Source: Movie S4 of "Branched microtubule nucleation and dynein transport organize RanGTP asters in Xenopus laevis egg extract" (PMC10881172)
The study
The authors add constitutively active RanGTP to meiotic M-phase frog egg extract, a cell-free system with no centrosomes added, and ask how the motor dynein and the nucleation of microtubules from existing microtubules together shape what assembles. They compare extract with active dynein to extract with dynein inhibited; the structures formed under inhibition are called "feathers".

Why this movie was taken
It is a close view of a RanGTP feather by TIRF microscopy, which images only a thin layer next to the glass, in a flow chamber. The caption does not name the dynein inhibitor used. Microtubules are labelled with Atto647-tubulin and endogenous NEDD1, a component of the microtubule nucleation complex, with an Atto488-labelled antibody. The file is one merged panel, apparently microtubules magenta and NEDD1 green, as elsewhere in the paper; overlap looks white. One frame every 2 s, clock 0 to 118 s. Scale bar 10 µm.

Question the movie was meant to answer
Where is NEDD1 relative to the microtubules, and how do both signals change over time?

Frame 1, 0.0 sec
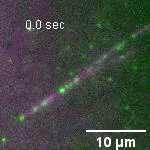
The feather's microtubules are already assembled here as a thin, sparse array, with NEDD1 spread along it in discrete patches. M-phase egg extract supplies tubulin, motors and nucleation factors, but no centrosomes were added. Active RanGTP is known to free TPX2 and also augmin from importins (PMC10318467). Augmin on an existing microtubule can then recruit the γ-tubulin ring complex through NEDD1, so that a daughter grows at a shallow angle with the mother's polarity. Dynein normally gathers minus ends into focused asters or poles; with dynein inhibited, the output of branching nucleation should stay unfocused. The movie asks where NEDD1 sits and whether it accumulates as microtubules are added.

At this moment, tubulin marks a nearly straight line at least 25 µm long, faint at its narrow end and continuing out of view at the other. It is probably a thin bundle, because tubulin roughly doubles away from the narrow end. Near the far end a second strand lies beside it at a shallow angle, consistent with branching, although two separate microtubules lying close together would look the same. NEDD1 forms one strong spot about 8 µm from the narrow end, called the midway spot below, a spot at the narrow end itself and several weaker ones, leaving stretches of microtubule with little signal. Other spots lie off the array, probably unbound complexes or antibody on the glass. Polarity and nucleation activity cannot be read from one frame.

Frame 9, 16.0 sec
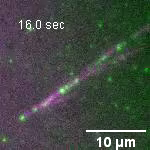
The feather is adding microtubule polymer on its existing strand, in a pattern that fits branching nucleation. From about 6 s, tubulin brightens between the paler NEDD1 patches and the strong midway spot. By 10 to 16 s this stretch has broadened into a narrow wedge, whose free side splays off at a shallow angle just short of the midway spot. Probably one or more daughters started near the paler patches and are growing toward the forked part of the array. A pre-existing microtubule swinging into the thin TIRF layer could look similar.

The second strand also lengthens in that direction, by roughly 1 to 1.5 µm in 14 s, so the plus ends probably point that way.

The main NEDD1 spots barely move, which argues against the whole strand sliding, and most change little while tubulin rises. One site does gain: near the fork, about 17 µm from the narrow end, a NEDD1 spot brightens at about 10 s and stays, with no lasting tubulin rise at that place. That fits a nucleation complex binding an existing microtubule, with no daughter visible there yet. Around the wedge, the new polymer probably comes from complexes already bound, or from too few new ones to resolve.

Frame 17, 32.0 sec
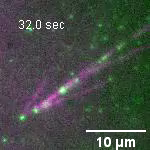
The feather is becoming a branched array whose arms keep pointing toward its forked side. The arm that began as the wedge near the midway spot lengthens by roughly 5 to 6 µm in 16 s, about 20 µm/min. That is more than twice the mean plus-end speed of 8.3 µm/min measured in other RanGTP branched networks in this extract (PMC6519983), but its steady advance still favours growth over a whole filament swinging into view.

A second arm appears between 24 and 26 s on the opposite side, reaching about 6 µm from the NEDD1 spot at the narrow end. As it appears, tubulin drops along the strand between that spot and the next one, where it had risen since about 14 s. So it is probably an existing daughter that lay beside its mother and then splayed off, not new polymer. Its tip then extends slightly, also toward the fork, as expected if daughters inherit the mother's polarity.

By 30 s the main strand carries about half as much tubulin again as at 0 s, but only about a quarter more NEDD1. Part of that gain is local: the second spot from the narrow end brightens steadily from about 26 s, and the midway spot slowly enlarges, although its peak is near the display limit. NEDD1 stays sparse on the new arms.

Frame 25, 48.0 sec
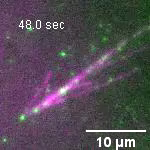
The feather is thickening and fanning out with one apparent polarity, as expected when daughters branch from daughters and mothers alike and no dynein gathers their minus ends. The arm growing toward the fork lengthens by roughly another 5 to 6 µm, still about 20 µm/min, so one plus end has probably kept growing at a constant, fast rate since the arm emerged. From about 40 s, tubulin widens just beyond the midway spot, and by 48 s a separate short arm splays off there, probably a new daughter, although a filament tilting into view is possible. The opposite arm dims, then returns about 2 µm longer, so its tip is probably moving in and out of the TIRF layer.

Tubulin climbs most along the older strand, probably because daughters overlap there. NEDD1 stays mainly on that strand. The second spot from the narrow end keeps the brightness it gained, at nearly twice its starting level, and the midway spot goes on enlarging. Both fit complexes being retained on older polymer as more bind. The NEDD1 spot on the long arm was there before the microtubule passed it and changes little afterwards, so that overlap is not recruitment.

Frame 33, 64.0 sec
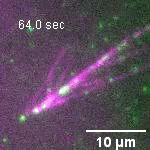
The feather is still building arms with the same apparent polarity, and NEDD1 gains further on the older strand. The midway NEDD1 spot, which has been growing slowly, enlarges by about half from about 58 s, and by 60 to 62 s another spot appears just beyond the second one from the narrow end and persists at 64 s. Both fit γ-tubulin complexes being recruited to existing microtubules, although bound complexes moving into the TIRF layer could look similar.

The opposite arm barely advances until about 54 s, then gains roughly 4 µm in 10 s. That is only slightly faster than the arm on the fork side grew, so most of it is probably plus-end growth, perhaps joined by tilting into view. A faint strand beside it at 64 s may be another daughter. The short arm near the midway spot extends about 2 µm, and the long arm leaves the field.

Tubulin also fills in along the main strand toward the fork, as overlapping daughters would produce. NEDD1 remains sparse on the outer arms, so most detected nucleation complexes stay on older polymer.

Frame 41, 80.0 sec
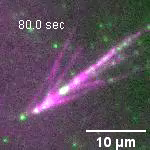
The feather keeps fanning out, and NEDD1 now spreads along the forward half of its older strand. About 20 µm from the narrow end a patch strengthens at 70 to 72 s. About 14 µm along, another appears within a single 2 s step at 74 s, with only a modest tubulin rise, and persists. By 78 to 80 s pale NEDD1 signal runs almost continuously between them. Such a sudden step fits a cluster of γ-tubulin complexes landing on the bundle better than slow binding one by one, though a bundle settling closer to the glass could contribute. The midway spot stays bright. The site beyond the second spot from the narrow end keeps its gain, and from about 70 s NEDD1 also builds up beside it, on the flank from which the opposite arms diverge, where complexes could seed such arms.

On the opposite side, the faint strand proves to be a second arm. It extends roughly 3 to 4 µm by about 74 s, then nearly stalls. Its neighbour gains nearly 3 µm by 72 s, about 20 µm/min, before its distal part dims. The short arm sharpens without clear advance, and the outer long arm fades. Depolymerization or tilting out of the TIRF layer could explain the fading. NEDD1 remains sparse on these arms, probably because younger polymer has bound fewer complexes.

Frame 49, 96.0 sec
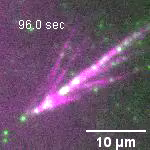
NEDD1 is concentrating at distinct sites on the older strand. About 2.5 µm forward of the midway spot, a patch that first stepped up at about 76 s steps up again at 88 s, becomes compact by 90 s and persists. Another site farther along sharpens over the same period. Augmin-bound γ-tubulin complexes are probably accumulating on overlapping microtubules, each a possible start for a daughter, although clustering of complexes already there or settling toward the glass could contribute.

Tubulin also strengthens along this strand. From about 82 s a short arm splays off near its forward end, beside a NEDD1 spot already present at 80 s, and creeps about 1 µm outward by 96 s. It follows the path of the second strand seen from the start, so it may be a daughter growing along that strand, or the strand settling toward the glass. The outer long arm regains a little signal around 86 s and dims again, favouring tilting over depolymerization.

The opposite arms flicker without clear net growth, but by 96 s a NEDD1 site is distinct on one of them, an early sign of complexes binding younger polymer. The main NEDD1 spots stay nearly in place and the arms remain splayed, with no sign of the gathering that active dynein would normally produce.

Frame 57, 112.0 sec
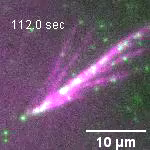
The feather is still extending forward, and NEDD1 now sits on younger polymer as well as the older strand. The short arm along the second strand's path lengthens by roughly 3 µm in 16 s, but about 2 µm of that comes in one 2 s step near 102 s. That step is too fast for polymerization, so growth is probably joined by filament settling into the TIRF layer. A NEDD1 spot near its former tip is distinct by 98 s, then persists almost in place as the arm extends past it, and the site on the opposite arm also persists. Both fit γ-tubulin complexes binding daughters, which could let them branch in turn, although a complex stuck to the glass could look the same.

Along the forward older strand, a close pair of NEDD1 sites brightens, and another appears beyond it from about 100 s, while tubulin strengthens around them. Near the narrow end, signal fills in between two NEDD1 spots by 110 s. Recruitment probably follows the added polymer, though settling into the TIRF layer could contribute.

The inner opposite arm gains between 1 and 2 µm, mostly around 100 s, then wavers, so growth and tilting probably both contribute. The array remains splayed.

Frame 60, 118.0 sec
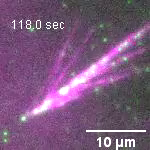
The feather is consolidating, with NEDD1 joining up along its older strand while the outer arms advance little in these 6 s. Between the midway spot and the forward half, separate NEDD1 sites become a nearly continuous run by 116 to 118 s, and tubulin stays strong around them. Probably more γ-tubulin complexes bind where mothers and daughters overlap, though settling closer to the glass could contribute.

NEDD1 on the arms holds steady. The spot on the lower forward arm flares for one frame at 112 s and is back at its usual level by 114 s, so a passing complex is more likely than loss of bound ones. The spot on the neighbouring forward arm and the one on the opposite arm persist. The opposite arms sharpen again, probably by tilting.

Over two minutes tubulin rose first and NEDD1 built up later, mainly on older polymer. That order fits branching nucleation feeding itself, but individual branch starts were not resolved. The arms remain splayed, as expected without dynein's gathering of minus ends.

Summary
RanGTP is known to release TPX2 and augmin from importins (PMC10318467), and augmin can then recruit γ-tubulin complexes through NEDD1 to existing microtubules. Daughters formed this way mostly grow at shallow angles with the mother's polarity (PMC6959992) and become new templates. The movie fits this cycle. At 0 s a sparse strand, at least 25 µm long, already carries discrete NEDD1 spots. Between 6 and 32 s tubulin thickens it and arms splay off. The clearest arm advances steadily at about 20 µm/min until it leaves the field, over twice the mean plus-end speed in other branched networks (8.3 µm/min, PMC6519983). By 64 s the strand is much denser, with arms on both sides pointing the same way. NEDD1 gains start early at a few sites, then spread from about 58 s and become nearly continuous in places by 118 s. The outer arms gain few spots. Some sudden appearances probably reflect filaments splaying off the strand or tilting through the TIRF layer. The arms never gather into a focus; in the study's companion movie of active-dynein extract, asters form instead.

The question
The movie answers this partly. Location is fairly clear: NEDD1 lies in patches along the microtubules, mostly on the older strand, and is sparse on younger arms (0, 32, 64, 96 s). Both signals rise. Tubulin across the array passes half of its total rise at about 54 s and NEDD1 at about 74 s. Early NEDD1 gains are local and lasting: a site near the fork at 10 s, and the second spot from the narrow end from about 26 s. Later ones often come as steps within 2 to 4 s (74, 76, 88 s). The 20 s lag is approximate, because tubulin on the strand nears display saturation from about 70 s and bundles may settle toward the glass. In other RanGTP networks augmin and γ-tubulin complexes were likewise not seen on the first microtubules and appeared as more nucleated (PMC6519983). Individual branch starts are not resolved, so NEDD1 is not shown to trigger each daughter.

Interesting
First, the main NEDD1 spots shift only about 0.2 to 0.3 µm in 118 s, matching the drift of off-array spots, so the older strand probably does not slide. A companion movie agrees: most NEDD1 tracks drawn on a feather stay within about 1 µm, with a few long ones, whereas on an aster with active dynein most run inward for several micrometres. Parallel microtubules may give Eg5 little to push apart. Confidence is moderate, since spots or strand may stick to the glass here; tubulin speckles with and without Eg5 inhibition would test this.

Second, NEDD1 remains at the feather's narrow end, where tubulin stays weak, and the first opposite arm traces back to this spot. It could mark founding minus ends; confidence is low because a complex on the glass could look identical. EB1 comets and a minus-end marker would help.

Third, NEDD1 favours older, denser polymer. TPX2 binds slowly and so collects on older lattice, and branches start there before newer lattice (PMC6519983), which would explain this, but microtubule number alone could too. I am fairly sure of the pattern, not its cause. Separate-channel intensities normalised to tubulin, with augmin depletion and photobleaching recovery, could distinguish recruitment, density and turnover.

